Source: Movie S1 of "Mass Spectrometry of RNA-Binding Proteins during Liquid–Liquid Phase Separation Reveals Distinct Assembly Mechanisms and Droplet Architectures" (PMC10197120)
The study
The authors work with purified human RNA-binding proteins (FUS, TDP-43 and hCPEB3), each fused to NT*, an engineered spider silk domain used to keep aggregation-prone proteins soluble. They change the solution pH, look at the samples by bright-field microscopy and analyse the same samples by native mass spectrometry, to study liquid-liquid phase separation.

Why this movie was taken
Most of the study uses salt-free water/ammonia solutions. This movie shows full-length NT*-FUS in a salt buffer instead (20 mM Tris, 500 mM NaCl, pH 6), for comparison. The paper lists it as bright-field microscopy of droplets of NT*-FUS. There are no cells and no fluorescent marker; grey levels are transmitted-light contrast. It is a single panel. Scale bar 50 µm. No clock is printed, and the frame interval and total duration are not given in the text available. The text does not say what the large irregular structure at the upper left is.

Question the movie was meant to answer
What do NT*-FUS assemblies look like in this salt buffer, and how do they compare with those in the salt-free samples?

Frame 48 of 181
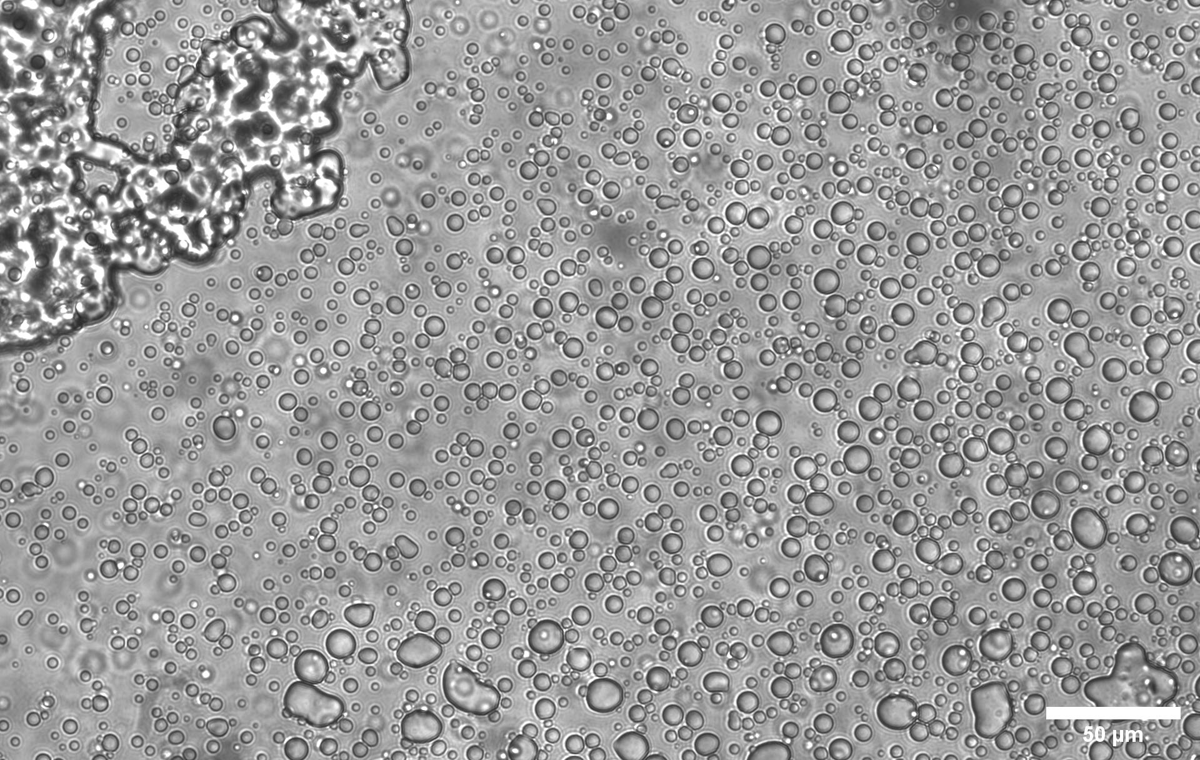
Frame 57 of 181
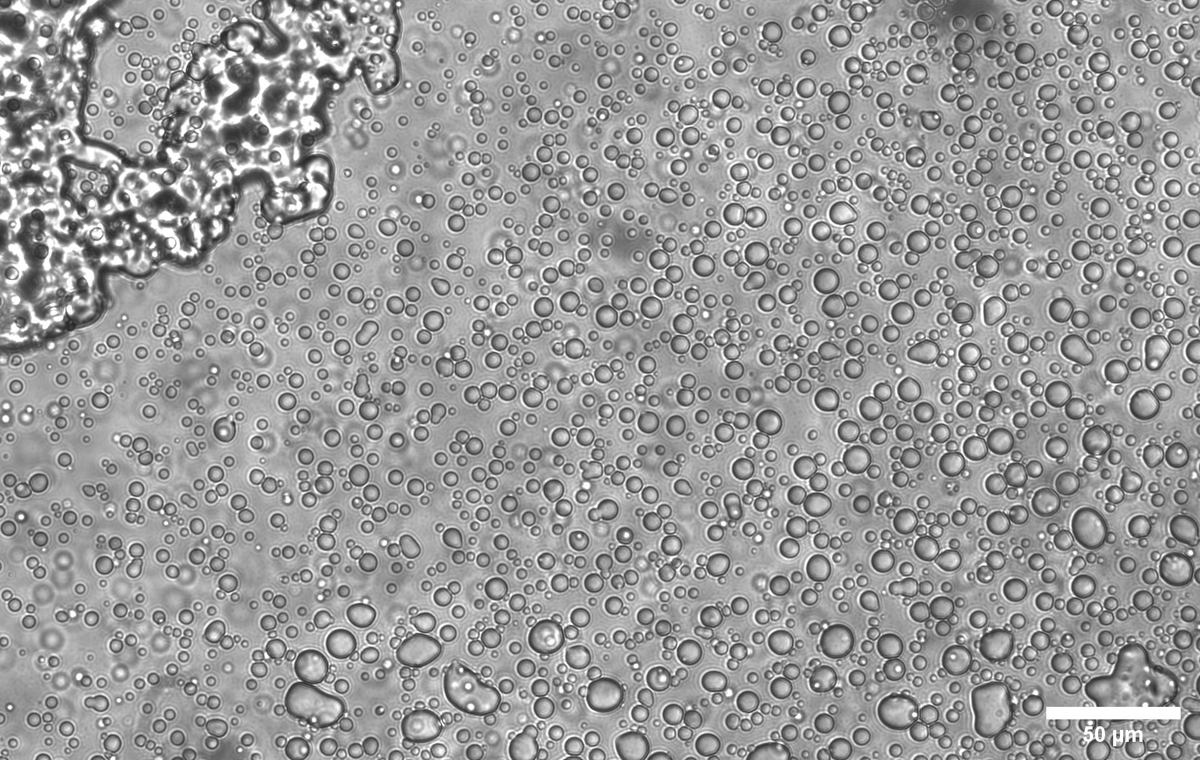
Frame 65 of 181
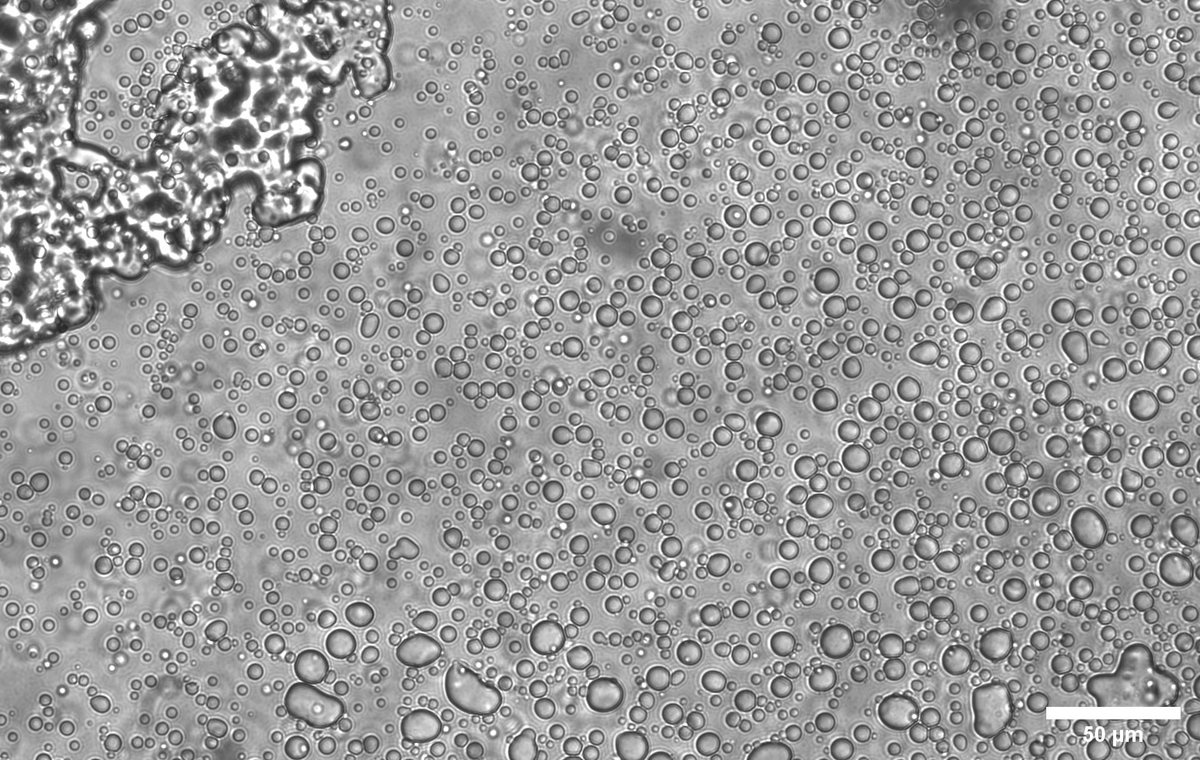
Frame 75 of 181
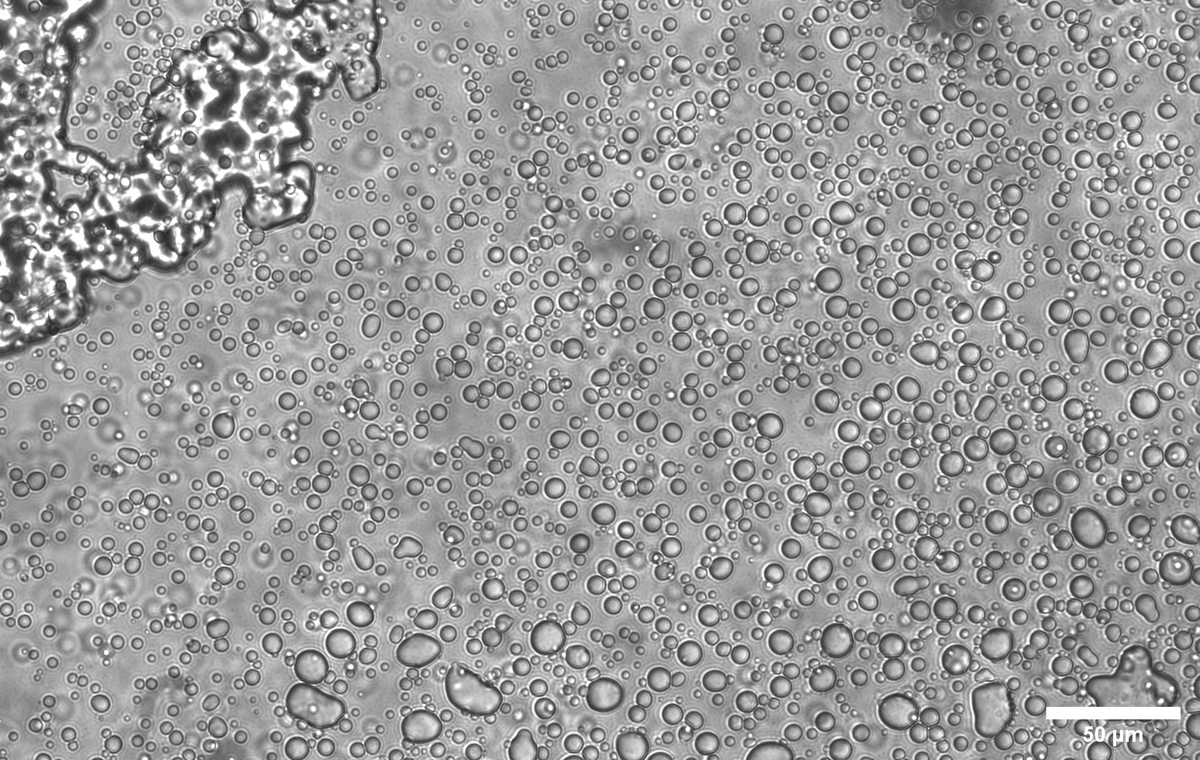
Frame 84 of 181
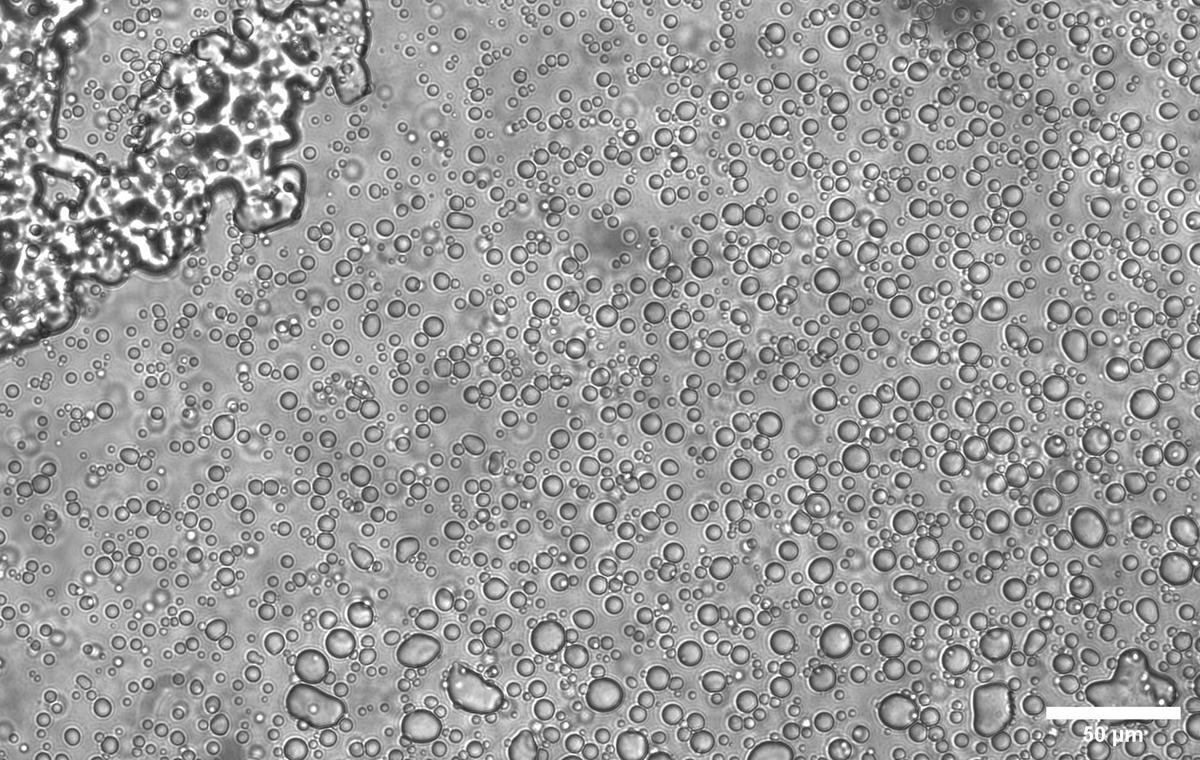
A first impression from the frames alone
A droplet and a short string of smaller beads travel with the porous mass without merging into it. From about frame 42 a round droplet sits under the hook's lower tip. It keeps nearly the same place relative to the hook through frames 57, 73, 83, 102, 123, 155 and 181, while the hook crosses tens of micrometres of glass. From about frame 83 smaller beads hang below it in a line. This corrects my earlier notes, which called droplets at the hook fixed. It would be the only sign here that the mass adheres to droplets: contact lasts over a hundred frames, yet there is no wetting, engulfment or neck, while free droplets fuse in a few frames. Inference: the mass's surface differs from droplet protein (gelled, coated or another composition), or a thin film or tether holds the droplet off. Successive fixed droplets passing the same point could mimic this at sparse sampling.

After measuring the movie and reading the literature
Drifting protein clump carries droplets without swallowing them
A drifting protein clump carries the same liquid droplet at its tip for the whole 15-minute movie and gathers a short string of others below it, but touching droplets that stay unmerged for minutes also occur on the bare glass, so the clump need not have a special surface.

What could not be tested comes first. There is no z-stack, label or second movie, so the contact between mass and droplet, its wetting and the mass's composition are unknown. Everything below concerns one mass in one movie.

A large porous mass drifts slowly left and down across NT*-FUS droplets in salt buffer. The first reader noticed a droplet travelling under its hooked tip. That is real. Tracked from its own outline in lab coordinates, the droplet was followed in 181 of 181 frames (15 minutes at 5 s) and moved about 77 µm with the hook. Over 10-frame gaps its image matches itself at 0.85 in hook coordinates and 0.31 in lab coordinates, so a succession of glass droplets is ruled out. Step-by-step correlations with the hook are moderate, 0.56 and 0.69.

Two details need correcting. The droplet is attached from frame 1, not 42, and is not alone: a shoulder droplet and a growing group on the leading flank also ride, whereas the trailing side inspected stays bare. The string assembles from about frame 67. One bead fuses with a droplet it meets at frames 96-97, rounds up and is still carried; a tiny bead later appears to merge into it. A string hanging mostly across the direction of travel is hard to push, so I infer adhesion.

The interpretation is weaker. The reader took absence of merging to mean that the mass has a different surface, because free droplets fuse in a few frames. Fusion is quick once begun, but its onset can be slow. On the glass, 4 of 5 hand-picked pairs remained in apparent contact, unfused, in all 13 frames sampled from 121 to 181; the fifth showed a gap. One of the four lasts from about frame 76, some 9 minutes, while one partner fuses with a third droplet. These are examples, not a rate: my automated count disagreed and failed its positive control. Long contact without absorption therefore does not show that the mass is coated or different, though it does not exclude it. 'No wetting' is not secure either, because the droplet's top overlaps the hook's dark rim. Its radius changes by -8%, which focus or shape could explain.

The paper reports minute-scale fusion and, in Figure S2a, carried-over amorphous aggregates; its salt-free FUS panel shows similar granular masses and touching droplets. It does not describe towing in the passages read. Simulated condensates that touch without fusing are published (PMC11788481). The ordinary reading is an aggregate or packed droplet cluster collecting sticky, slow-to-fuse droplets. Labelled protein and confocal z-stacks at the contact would decide.

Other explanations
1. The mass surface differs from droplet protein (gelled, coated, other composition) and that is why the droplet is not absorbed. About 20% as the main cause: the mass keeps its shape and the authors call similar bodies amorphous aggregates, but 4 of 5 chosen glass pairs also stay unmerged without any mass. That the mass is solid-like at all: about 55%, compatible with the leading account.
2. Pure pushing by the leading edge, no adhesion: about 10%. Leading-side bias fits; the mostly sideways string that stays on after a fusion does not.
3. Successive glass droplets passing the same point: under 2%. Refuted by lab-frame tracking in 181/181 frames and 10-frame correlation 0.85 against 0.31. Glass droplets do slide past the tip at frames 1-25, so the test can see that case.
4. Droplet and hook at different heights, joined by an unseen film or tether: about 10%. Rim overlap allows it, and some glass droplets show through the moving mass, which therefore at least partly rides above them. Not testable here.

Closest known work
PMC10197120 (source; opened, passages): nearest for the system. Same movie; reports minute-scale fusion and aggregates, not adhesion, towing or the string.
PMC11788481 (opened, passages): nearest for the phenomenon. Simulated condensates that touch and fail to merge through kinetic arrest; no solid mass or drag.
PMC8924231 (opened, passages): simulated maturation against coalescence, partly fused or arrested states; no aggregate carrying droplets.
PMC11288893 (opened, passages): FUS droplet surfaces become beta-sheet rich over days to months; different timescale, no towing in the passages read.
PMC7988016 (opened; word search found no match for attach, adhere, coexist, amorphous, fusion or irregular).
PMC12661020 and PMC10539382 (search abstracts only): condensate wetting of surfaces; droplets in fibrillar networks.
Left as new: only the single example of an NT*-FUS mass carrying and collecting droplets. The search covers titles and abstracts, so an earlier description inside a paper could be missed.

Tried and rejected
Template tracking of the droplet jumped near frame 61 when a bright out-of-focus spot crossed it; replaced by circle fits in hook coordinates and independently in lab coordinates.
Automated survival of touching glass pairs fell to near zero but lost pairs visible by eye: failed its positive control, not used, so no frequency is claimed.
Automated detection did not reliably find the tip droplet in the string; string history rests on registered montages and patch correlation.
Of five candidate glass pairs one (C) showed a gap and was dropped.
The 8% radius fall is not read as absorption: focus, rim overlap and rounding of an initially elongated droplet could give it.
Rejected from the first report: 'from frame 42' (it is there from frame 1) and 'only sign of adhesion' (others ride too). 'No wetting' cannot be established.

